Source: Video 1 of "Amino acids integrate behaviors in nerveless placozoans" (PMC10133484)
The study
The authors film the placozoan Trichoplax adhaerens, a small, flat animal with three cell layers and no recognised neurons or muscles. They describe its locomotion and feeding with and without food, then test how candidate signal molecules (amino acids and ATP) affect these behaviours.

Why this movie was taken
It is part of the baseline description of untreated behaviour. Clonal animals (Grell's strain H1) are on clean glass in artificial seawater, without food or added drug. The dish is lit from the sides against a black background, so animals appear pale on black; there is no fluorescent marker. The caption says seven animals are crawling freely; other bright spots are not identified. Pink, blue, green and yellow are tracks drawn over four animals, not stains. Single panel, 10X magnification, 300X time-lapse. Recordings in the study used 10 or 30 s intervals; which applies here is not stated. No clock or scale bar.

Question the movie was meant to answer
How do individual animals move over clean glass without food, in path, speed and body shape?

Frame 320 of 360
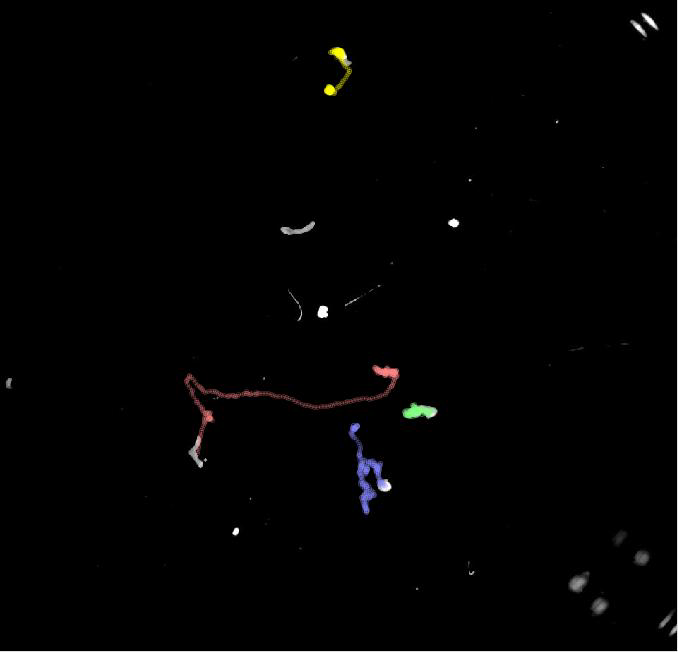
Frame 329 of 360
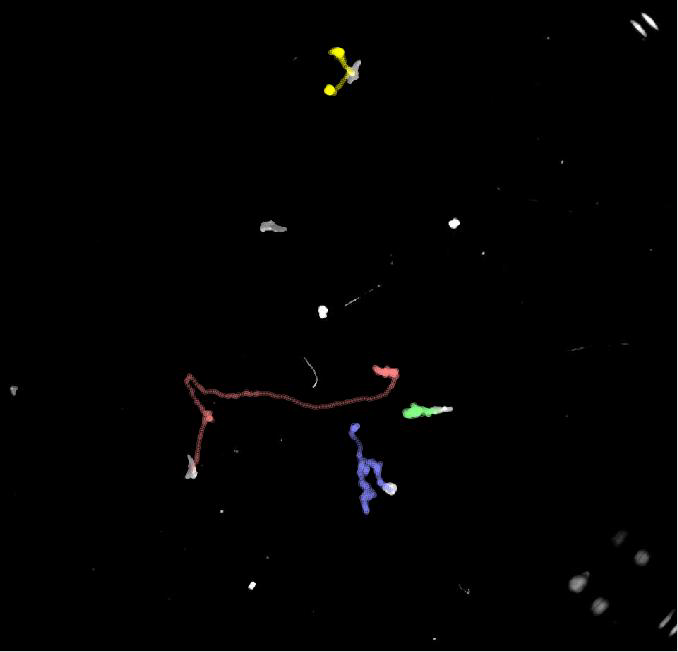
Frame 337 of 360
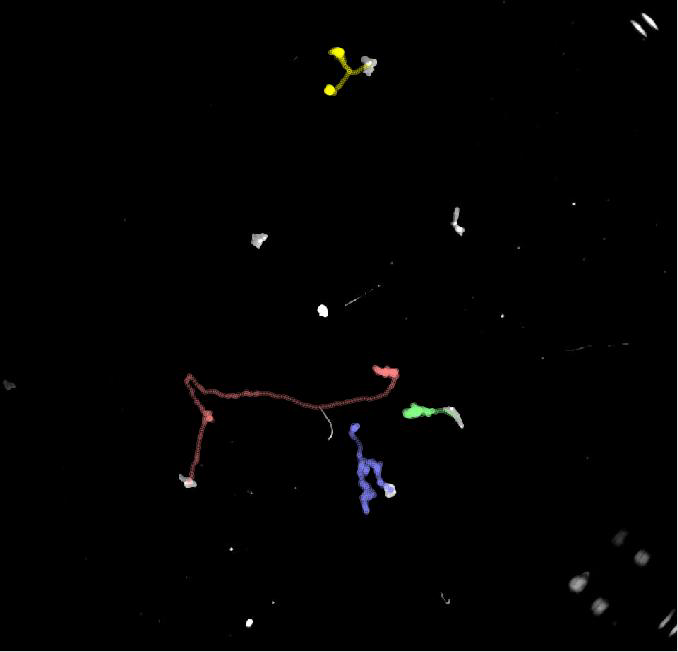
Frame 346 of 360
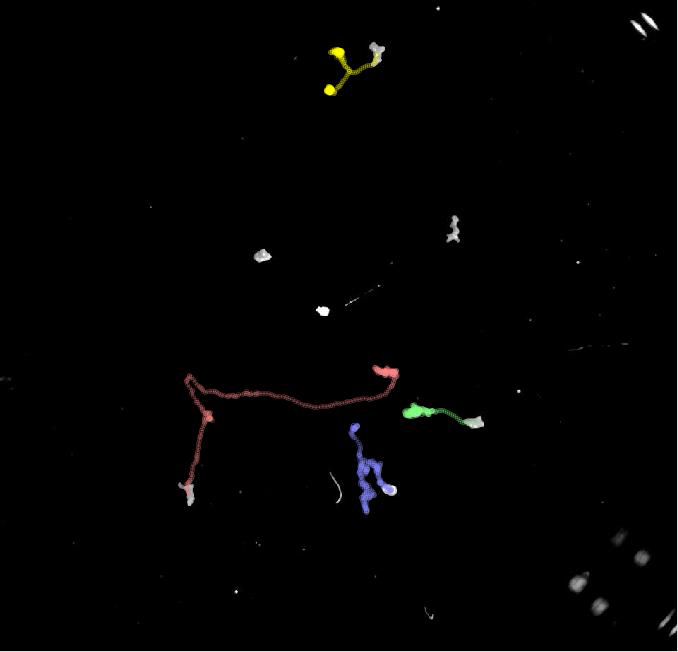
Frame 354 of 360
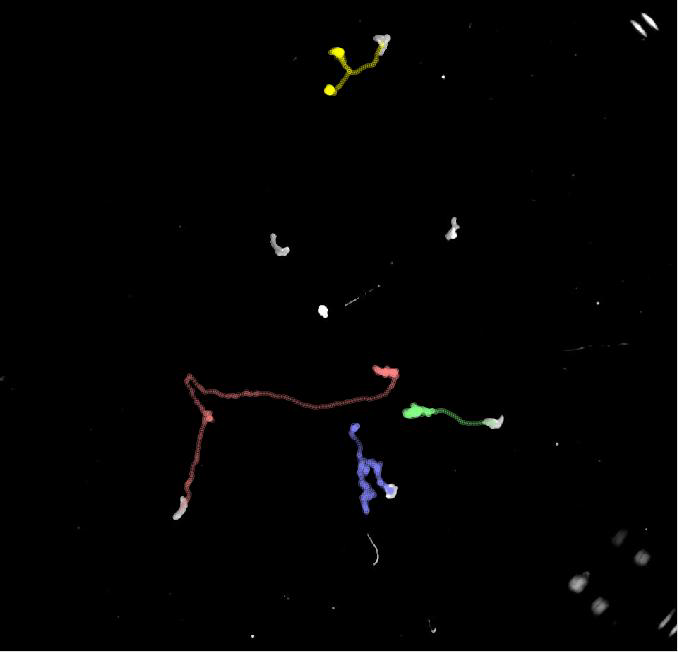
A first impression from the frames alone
Mobility is clustered in time across separate animals without a shared heading. Seen: in the sampled frames before about 300, one or two animals crawl persistently at once (blue early; pink and yellow from about 154-165). Between about frames 308 and 337, pink, upper left, yellow and green all begin or resume travel, and the upper right animal opens from compact to strip-like. By 346-354 four animals travel together. A weaker cluster occurs around 154-179, when pink and yellow leave within a few frames, blue shifts back along its trail and green throws a long lobe. Headings differ, so a directional cue is a poor fit. Inference: a non-directional change (temperature, vibration, oxygen, light, or a substance released by animals into still water) could raise the chance of starting a run in all of them. The notes treat runs as purely individual. With seven animals, chance clustering is quite possible.

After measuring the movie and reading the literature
Four of seven placozoans set off nearly together
Four of seven brainless animals began or resumed crawling within about two minutes of each other late in one film, but a test that allows for having searched the film puts this on the edge of chance, and no other film tested clearly repeats it.

No recording of temperature or vibration exists and this dish was filmed once, so what made these animals move is untested. What can be asked is whether they moved together more than chance allows.

Four of seven Trichoplax did set off close together. With the drawn tracks removed, pink resumes at frame 303, upper left leaves at 310, green at 312 and yellow at 316. They travel in different directions to the end of the measurable window. Blue and centre stay, and upper right only stretches, later, as it had done twice before. Four moved at once at about 150 and 180, and five briefly at 240.

Each animal alternates pauses with runs lasting minutes, so there are few independent events. Shifting records against each other gives anything from p=0.02 to 0.86, depending on cut-offs. Correcting for that search gives 0.054-0.074: on the edge, not established. The seven-animal correlation is 0.098 and loses significance after a linear trend is removed (p=0.15). Several results point the other way: the variance test (p=0.026-0.061), six animals undetrended (p=0.009), and the five travellers, who stay correlated after detrending (p=0.003-0.012). That last group was picked afterwards, and shows nothing significant before frame 300.

Nor is a slow rise in activity a full answer. Net displacement rises across the film in five of seven animals and falls in two, and the number moving goes 1.28, 2.11, 2.09 before frame 300, then 3.69. The event itself makes much of the trend. The source paper's acceleration on glass takes hours, so mucus conditioning is only a guess here.

None of five drug-free segments in four other movies shows synchrony after detrending; one of five does before it. Drift, field position and a static scratch do not change at 300, which speaks against a lamp or flow jump but not against warmth or vibration. A weak shared cue would often be missed.

A released signal is the nearest published idea: Trichoplax groups pause together, but in contact or within about 200 micrometres, in order of distance. Here neighbours are about four to nine body lengths apart, and the nearest neighbour of upper left does not move.

The source paper shows single-animal oscillations and separate tracks, not timing between animals. So the four starts are real and unreported, but excess synchrony is not demonstrated. Individual runs overlapping by chance is the best account; a common trigger remains possible.

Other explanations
1. Shared non-directional trigger (temperature, vibration, light, water), about 20%. FOR: 4 of 7 onsets in 13 frames, unlike headings, jump to 3.69 moving. AGAINST: 3 of 7 do not start; static scratch unmoved and of constant brightness; drift unchanged at 300 (5.5, 5.3 px/frame); reflections brighten slowly all through, not at 300. These exclude a large lamp or flow jump, not heat or vibration. A weak trigger would be missed: injected bouts of 5, 10, 15 px were detected in 38, 78, 98% of trials.
2. Signal released by the animals, about 5%. FOR: coordinated pausing is published (PMC5612019). AGAINST: that needs contact or about 200 um and is ordered by distance; it concerns pausing. Here nearest neighbours are 84-179 px away, about 4-9 body lengths, and centre, nearest to upper left, does not move. Starting was not tested in that paper's text that I read.
3. Artefact, about 5%. Dense marks hide yellow and green before their runs (yellow visible area 9-57 px until 318), so their onsets are uncertain by several frames. No repeated frames, splice or shift above 1-2 px; runs visible by eye.
4. Directional cue or carriage by flow: rejected; headings differ, and debris drifts past animals that do not follow.

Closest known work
Nearest: PMC5612019 (opened). Trichoplax in groups without food pause together, about 4 min every 13 min, in contact or within about 200 um, spreading up to 3 mm. Same: timing shared between animals. Left as new if real: starting, not pausing, by separated animals with no order by distance.
PMC10133484 (opened): individual runs and pauses, acceleration over hours; no test of synchrony.
PMC8864292 (opened, passages): social aggregates of 2-15 on dense food; differs, needs food and contact.
PMC10498350 (opened, passages): thermotaxis to gradients of at least 0.1 C/cm; mean momentary speed not raised; shows temperature sensing, not shared starts.
PMC10089153 (search abstract only): order among cells within one animal.

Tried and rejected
Net-displacement correlation with circular shifts at detrend orders 0-2, log scale, leave-one-out, before 300; overlap at four thresholds; onset coincidence at five settings by three windows, then scan-corrected; injected-signal power; drift, brightness, field shift; five segments elsewhere. Withdrawn from my first version: that the source paper's slow acceleration explains this (plateau before 300 and the paper's longer time scale speak against), and an onset p range of 0.025-0.55, which left out higher values. First tracking run failed for memory, redone in a check.

